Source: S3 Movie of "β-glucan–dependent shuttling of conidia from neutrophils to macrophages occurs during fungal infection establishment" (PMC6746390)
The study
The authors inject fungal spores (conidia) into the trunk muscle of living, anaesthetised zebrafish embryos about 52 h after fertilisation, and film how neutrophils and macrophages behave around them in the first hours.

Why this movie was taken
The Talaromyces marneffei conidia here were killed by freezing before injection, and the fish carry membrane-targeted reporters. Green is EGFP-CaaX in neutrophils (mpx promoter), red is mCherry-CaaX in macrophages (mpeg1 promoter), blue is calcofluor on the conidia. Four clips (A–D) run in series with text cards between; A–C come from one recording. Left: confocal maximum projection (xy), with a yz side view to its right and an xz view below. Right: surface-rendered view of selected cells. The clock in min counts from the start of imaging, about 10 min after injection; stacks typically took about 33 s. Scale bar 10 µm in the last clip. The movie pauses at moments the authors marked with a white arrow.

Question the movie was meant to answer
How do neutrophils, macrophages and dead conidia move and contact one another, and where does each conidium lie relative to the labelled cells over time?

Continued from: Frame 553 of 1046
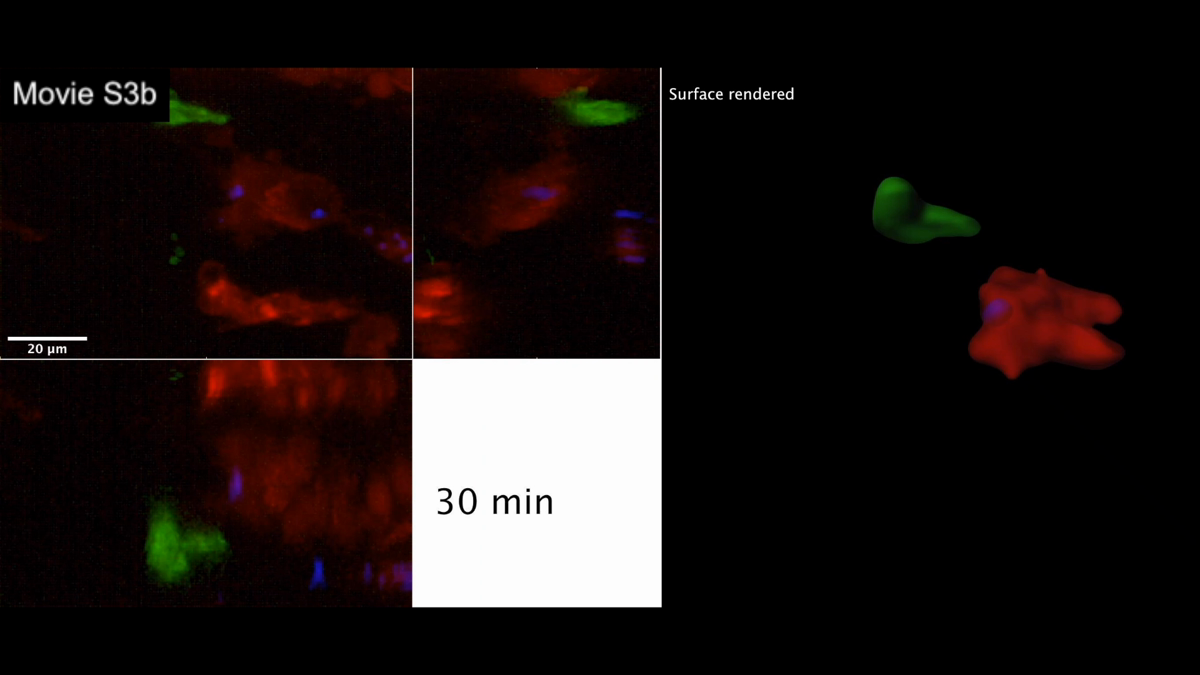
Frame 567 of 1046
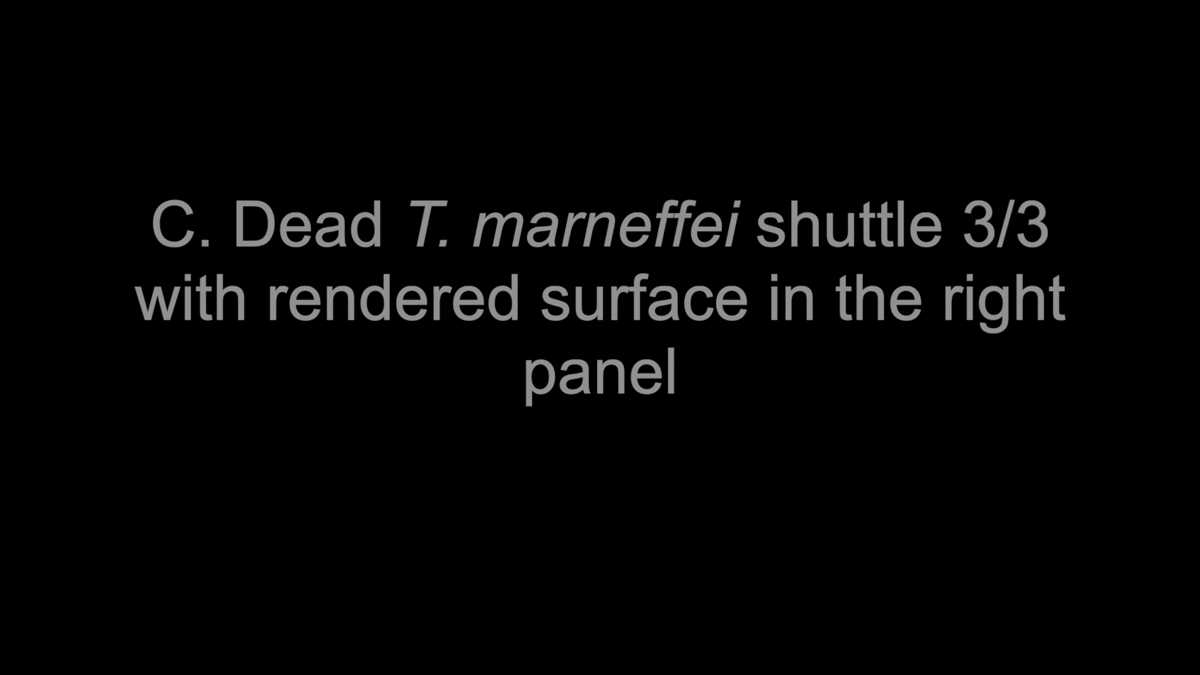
The phagocytes and dead conidia are out of view after 30 min, behind the title card for a third shuttle, so this interval shows no new behaviour and no biological time can be read from it.

Two hand-overs already show that a spore need not be alive to move from neutrophil to macrophage. The cue is therefore probably something that survives freezing, such as wall β-glucan, or a signal from the neutrophil itself. Clip C comes from the same fish and was chosen because a shuttle occurred, so a third case would strengthen the pattern within this infection without showing how often neutrophils give up spores. Contacts that end without transfer would be just as informative. The weakest point so far is the moment of release: it remains to be seen whether the spore is ever free between the two membranes, or stays touching both until the neutrophil lets go.

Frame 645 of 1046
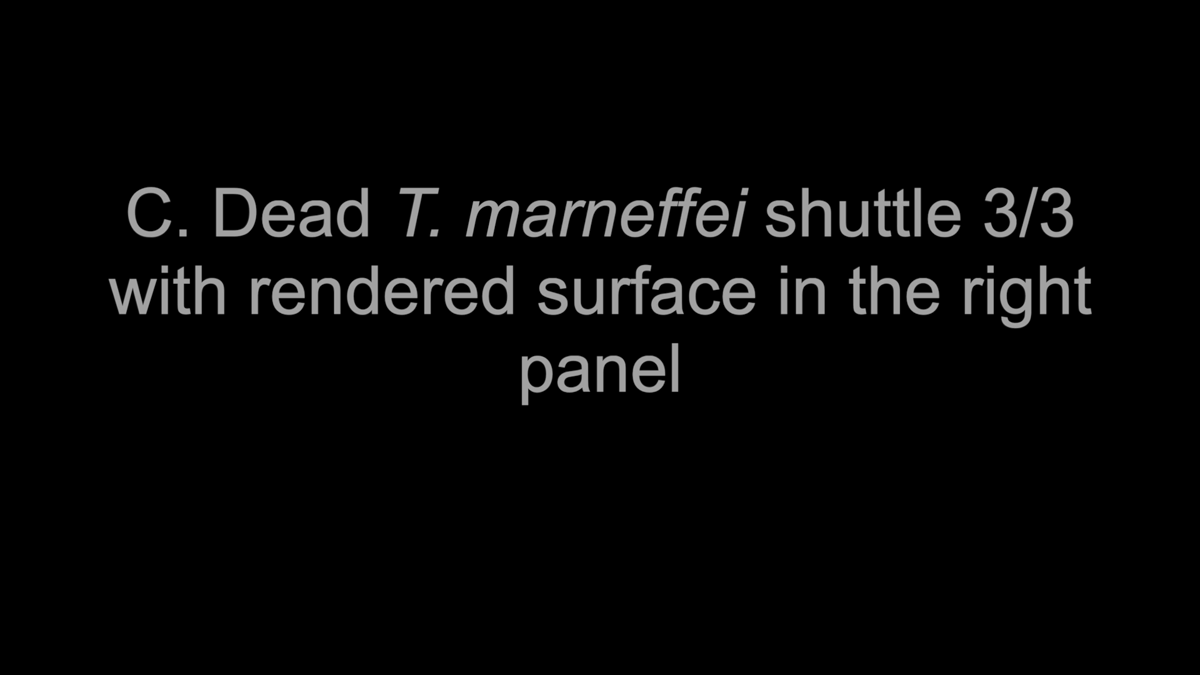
No neutrophil, macrophage or conidium is visible while the title card for the third shuttle holds and begins to fade, so nothing new can be said about the cells, and no biological time can be read from it.

One question the first two exchanges left open is which cell starts the hand-over. In the first, a macrophage had stretched a process to the neutrophil; in the second, the neutrophil crawled to the macrophage with its cargo. If the third neutrophil also travels to its partner, chance meetings of a motile donor in crowded tissue could explain the contact. If a macrophage reaches toward the spore-bearing end, it is probably sensing the exposed wall or a signal from the neutrophil. Because all three clips share one recording, the donor or recipient may also be a cell already seen, so the third case may not involve an entirely new pair.

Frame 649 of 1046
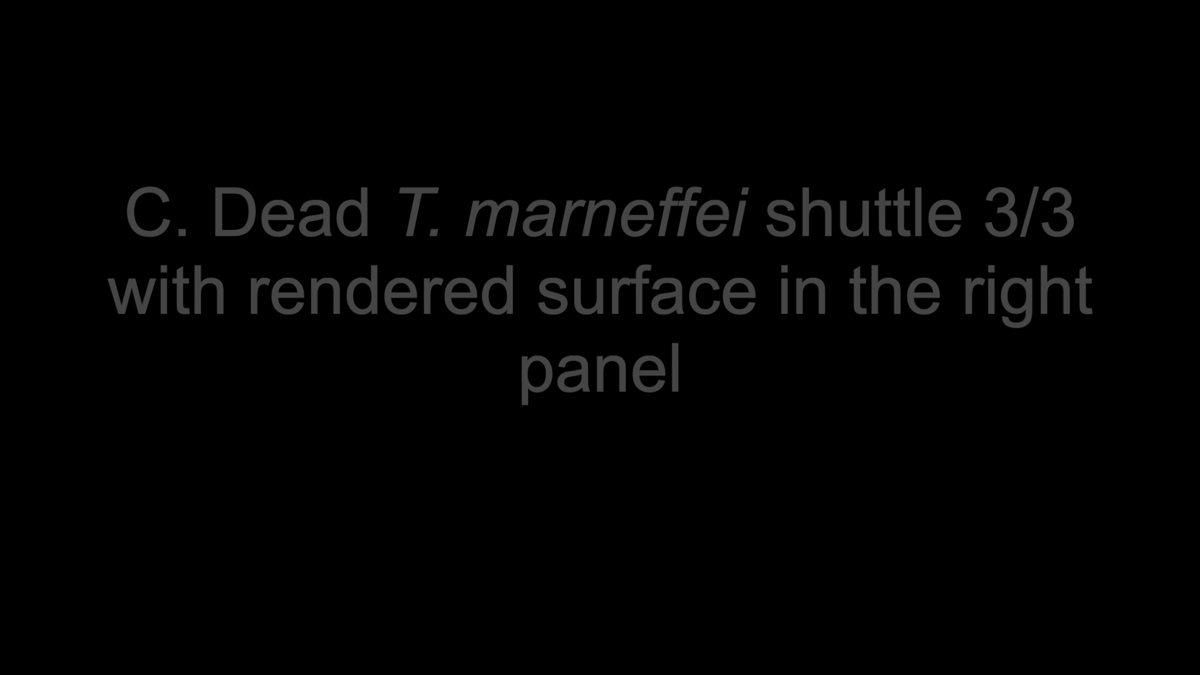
The neutrophils, macrophages and dead conidia are still out of view as the title card for the third shuttle fades, so this interval shows nothing of their behaviour and no biological time can be read from it.

One thing to watch is when the third hand-over falls on the clip's clock. In the first two, the neutrophil had given up its spore by about 20 min of imaging, while neutrophils were crawling among many spores and macrophages stood close by. A third transfer in that window would suggest that neutrophils can give up cargo soon after taking it, before they would be expected to age or die. A much later one would leave more room for a change in the neutrophil's condition. Since the authors chose these clips, even a shared timing would be only suggestive.

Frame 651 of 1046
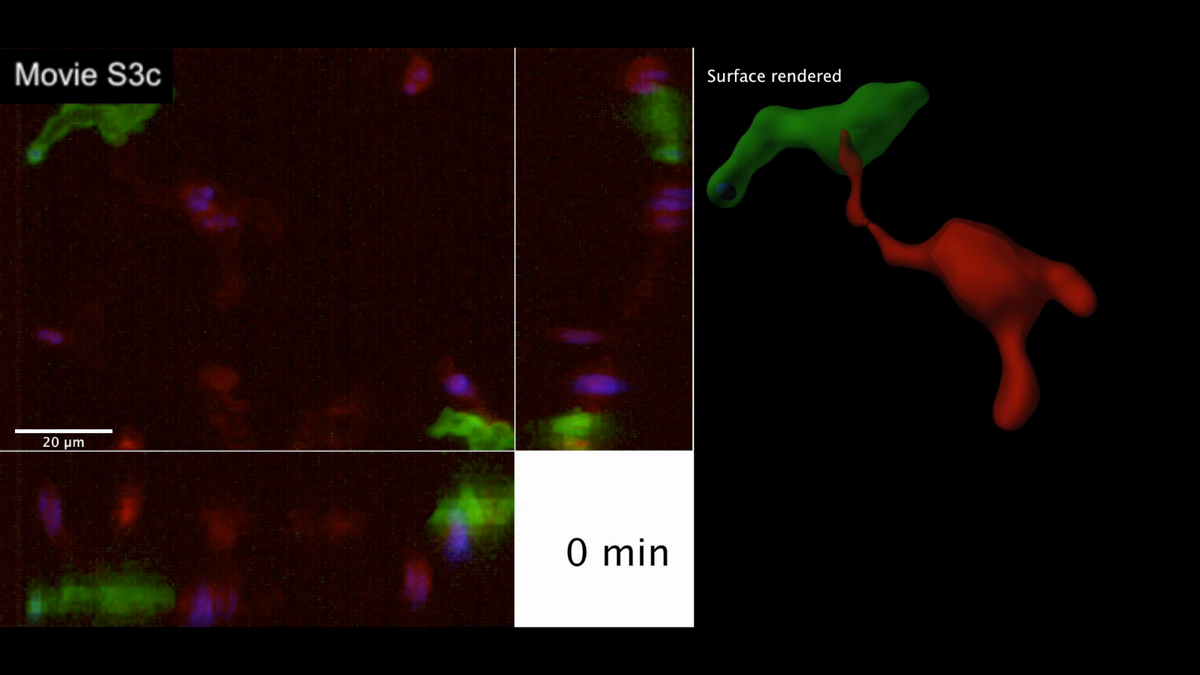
A macrophage is already reaching a neutrophil that carries a dead conidium when this sequence opens, but the spore has not changed hands. The neutrophil is polarised and about 30 µm long, with the spore at its narrow tip in all three views, as in the second donor. If that tip is again the uropod, the cargo is riding at the rear.

The rendered macrophage sends a thin, necked process to the neutrophil's broader part, some 15–20 µm from the spore. The side views put both cells at similar depth, so contact is plausible, although the process is very faint in the raw signal. Touching the body rather than the loaded end argues against the macrophage having homed precisely on the spore's wall; it may be sensing the neutrophil or simply probing.

At least two other conidia coincide with the macrophage's body, so it has probably bound or engulfed spores already. Earlier loading evidently does not stop it extending processes.

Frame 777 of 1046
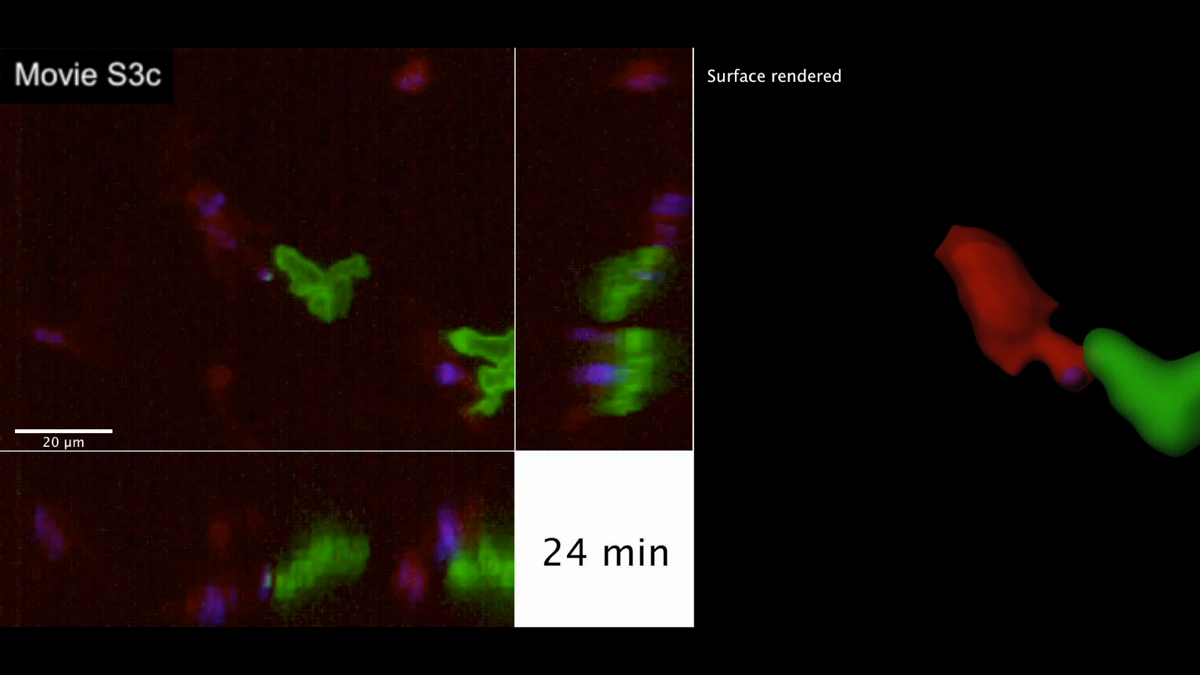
A third dead conidium passes from neutrophil to macrophage, again within about the first 20 min. The neutrophil crawls some 35 µm onto a nearly stationary macrophage in 6 min, spore still at its rear, so the early macrophage process did not pull the spore in along its length. At 9 min the spore sits at the neutrophil's tail tip against the macrophage. By 12 min the neutrophil has curled around the contact; a thin EGFP-CaaX strand still reaches the spore, and the rendering puts it in a curved macrophage process. The spore then hardly moves while the neutrophil reshapes beside it, so the macrophage is probably already anchoring it.

At 18 min, the arrowed moment, the donor's thin tail still touches the loaded process; by 24 min the spore sits at the process tip with the donor just beside it. I see no clearly free-spore stage. EGFP stays on the spore, about three times as strong relative to calcofluor as on other spores, which could be neutrophil membrane carried across or blur from the adjacent cell.

A second, brighter neutrophil, absent from the rendering, crosses the contact at 12–18 min and moves on to another loaded macrophage by 21–24 min, so the dimmer cell left beside the spore is very probably the donor.

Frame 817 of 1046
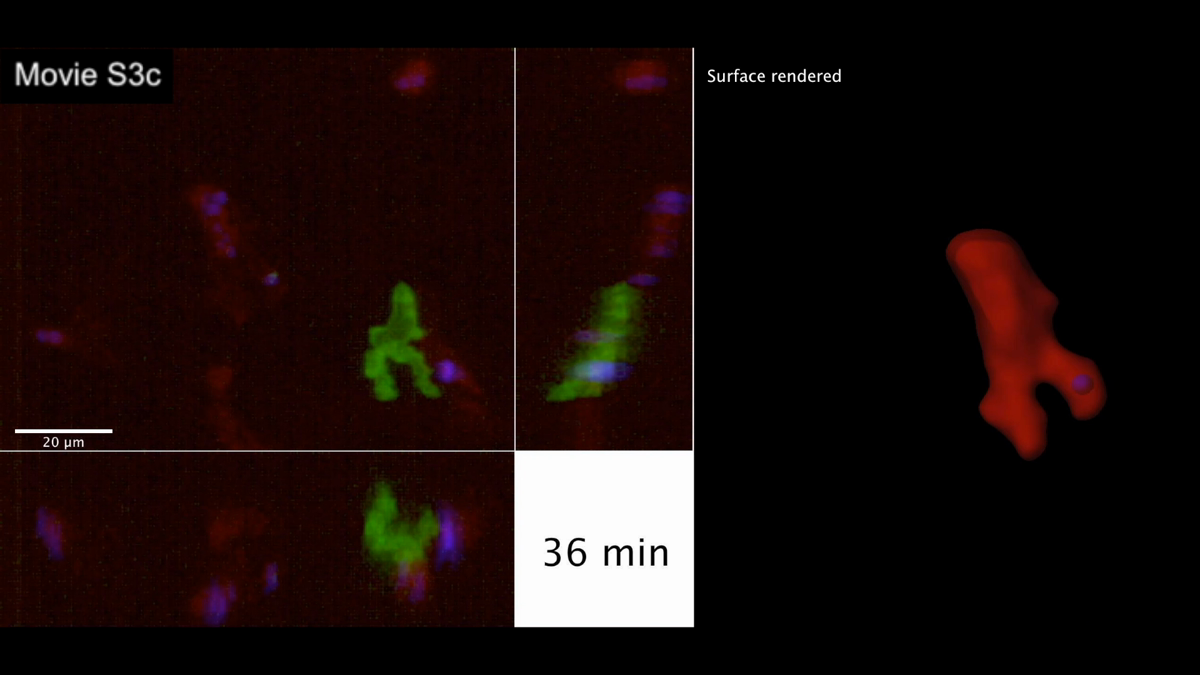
The macrophage now keeps the third dead conidium as the donor neutrophil departs. Their rendered surfaces part by 27 min, and by 36 min the neutrophil has crawled roughly 20 µm away while the spore has hardly moved. The rendered macrophage cover fluctuates: it extends past the spore at 27 min, is thin again at 30 min and extends past it at 33–36 min. The raw membrane signal there is also too faint to show whether uptake has closed.

A patch of EGFP signal persists on this spore after the neutrophil has gone, fading but still two to three times as strong relative to calcofluor as on other spores. Blur from the neighbour is now unlikely, and carried-over neutrophil membrane is more plausible; nibbling remains possible for this transfer.

The neutrophil stays motile, branching and reaching another spore, already associated with a different macrophage, by 36 min. A second neutrophil leaves that same spore behind after 27 min, so contact does not always bring visible transfer.

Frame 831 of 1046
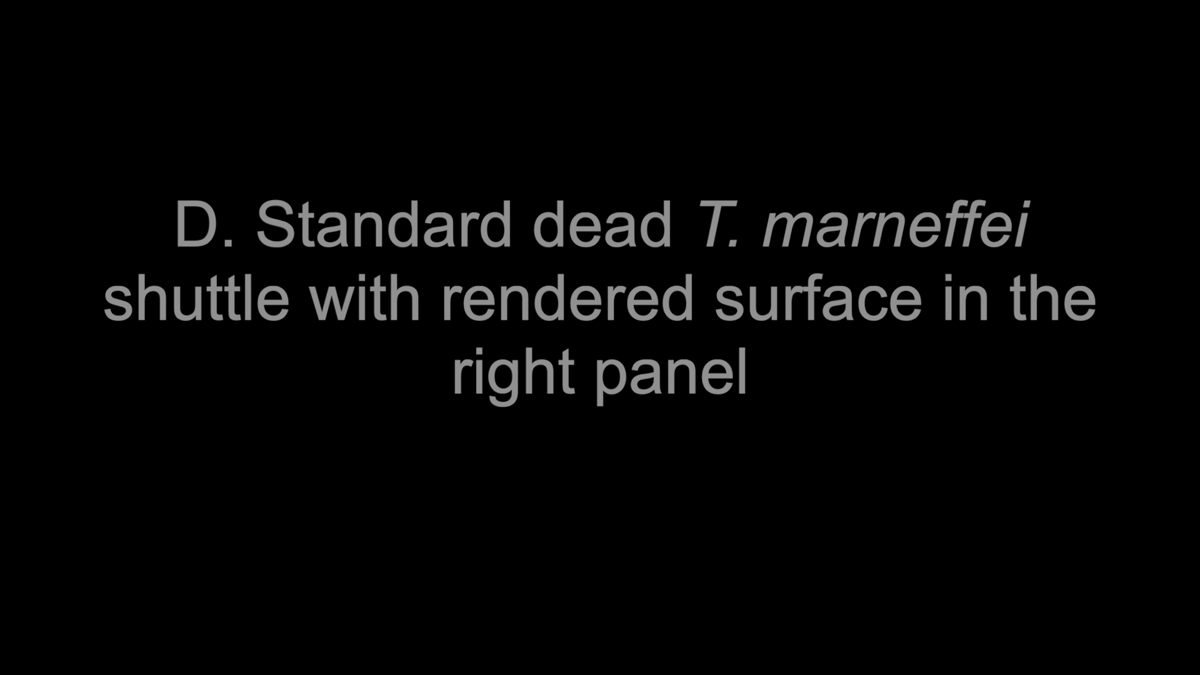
The neutrophils, macrophages and dead conidia are out of view after 36 min, behind the title card for a fourth shuttle, so this interval shows no new behaviour and no biological time can be read from it.

Clip D does not belong to the recording behind the first three, so it can test whether the neutrophil-to-macrophage direction holds beyond that one patch of tissue, although the background does not say whether it is a different fish. The card calls this shuttle "standard", which suggests the authors saw a typical form and some variants, but it does not say what sets them apart. The first three left it unsettled whether neutrophil membrane goes with the spore: the second showed no visible EGFP-CaaX on it, while the third kept a pale mixed signal. Both outcomes could be real if neutrophils release spores in more than one way, or the difference may only reflect how faint a thin membrane remnant is.

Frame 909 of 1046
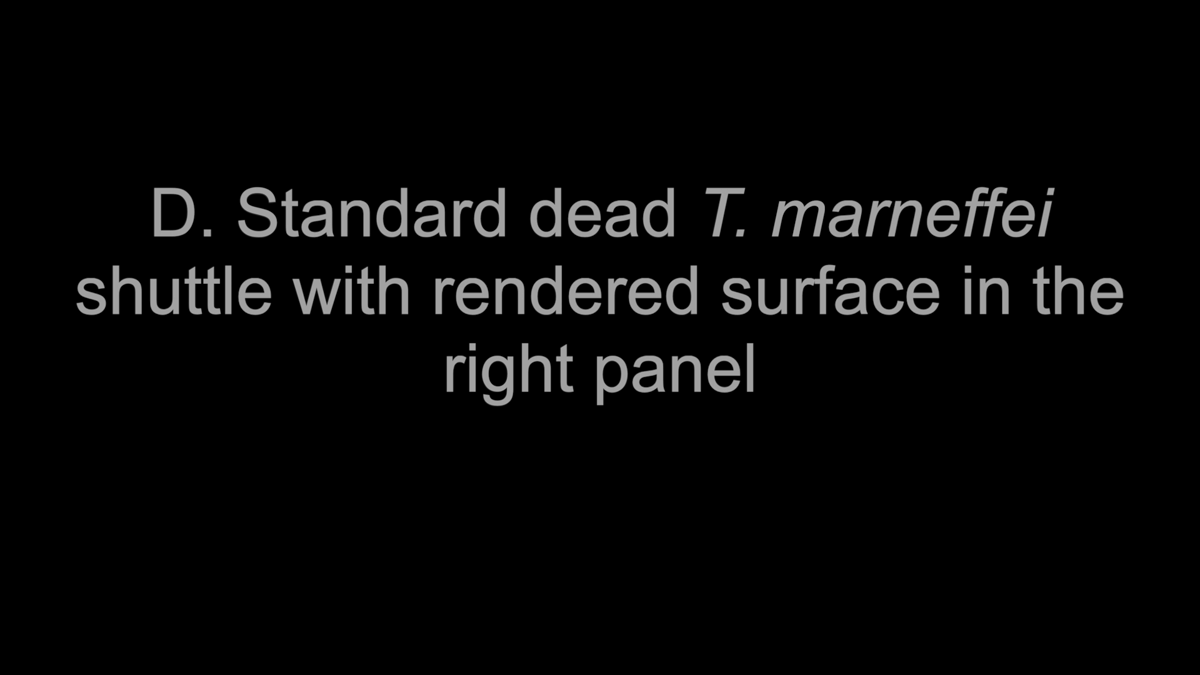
No neutrophil, macrophage or conidium is visible while the title card for the fourth shuttle holds and starts to fade, so nothing new can be said about the cells, and no biological time can be read from it.

The first three exchanges give this one something specific to test. In all three the neutrophil came to the hand-over with the dead spore at its trailing end: in the second and third it crawled onto a macrophage that hardly moved, and in the first a macrophage migrated in and reached that end with a process. If the fourth donor also hands over from its rear, the uropod is probably where cargo is most easily exposed or released, perhaps because the actomyosin contraction known from other work to retract the rear of crawling neutrophils [PMC3808352] helps push it out. A transfer from the front or the cell body would instead suggest that the contact site, not the neutrophil's polarity, sets where the spore leaves.

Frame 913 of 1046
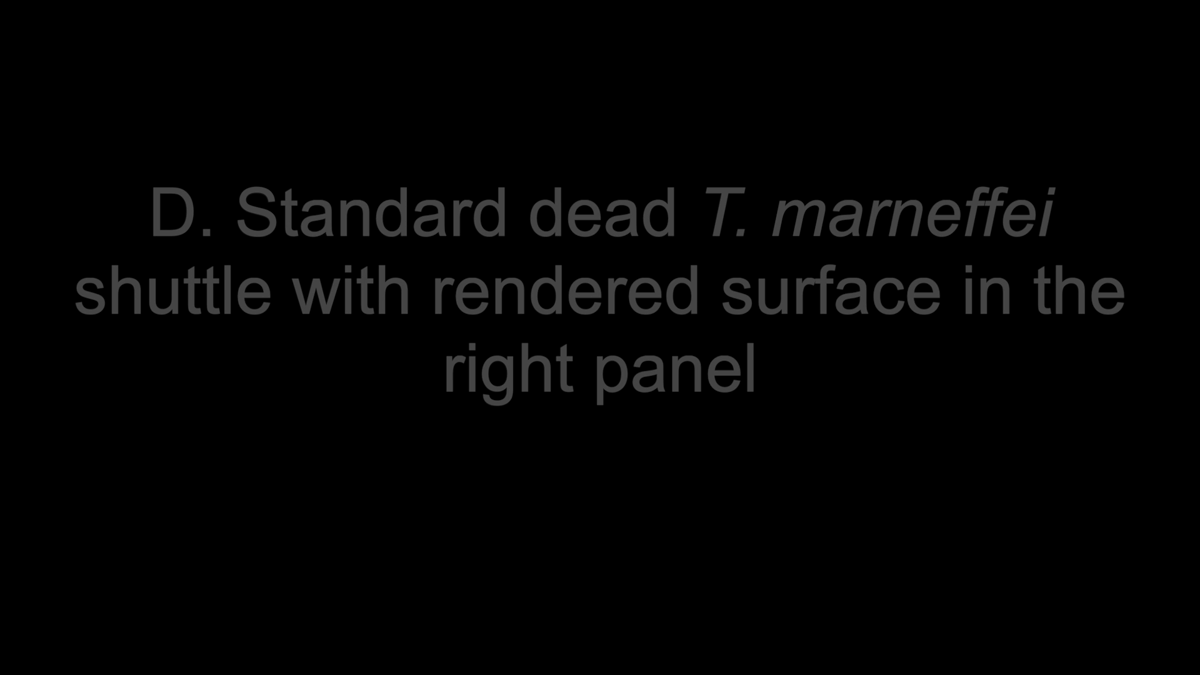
The neutrophils, macrophages and dead conidia are still out of view as the title card for the fourth shuttle fades, so this interval shows nothing of their behaviour and no biological time can be read from it.

One thing the fourth exchange could add is what the macrophage does with its surface at the moment of receipt. In the third, the spore seemed to be anchored at the tip of a process, with closure unresolved, and in the second it lay at the cell margin for several minutes before it was covered. If this spore too is held at the edge first, uptake is probably a fresh phagocytosis of a wall newly exposed by the neutrophil. If it appears deep inside the macrophage at once, with EGFP-CaaX around it, engulfment of a piece of neutrophil would fit better.

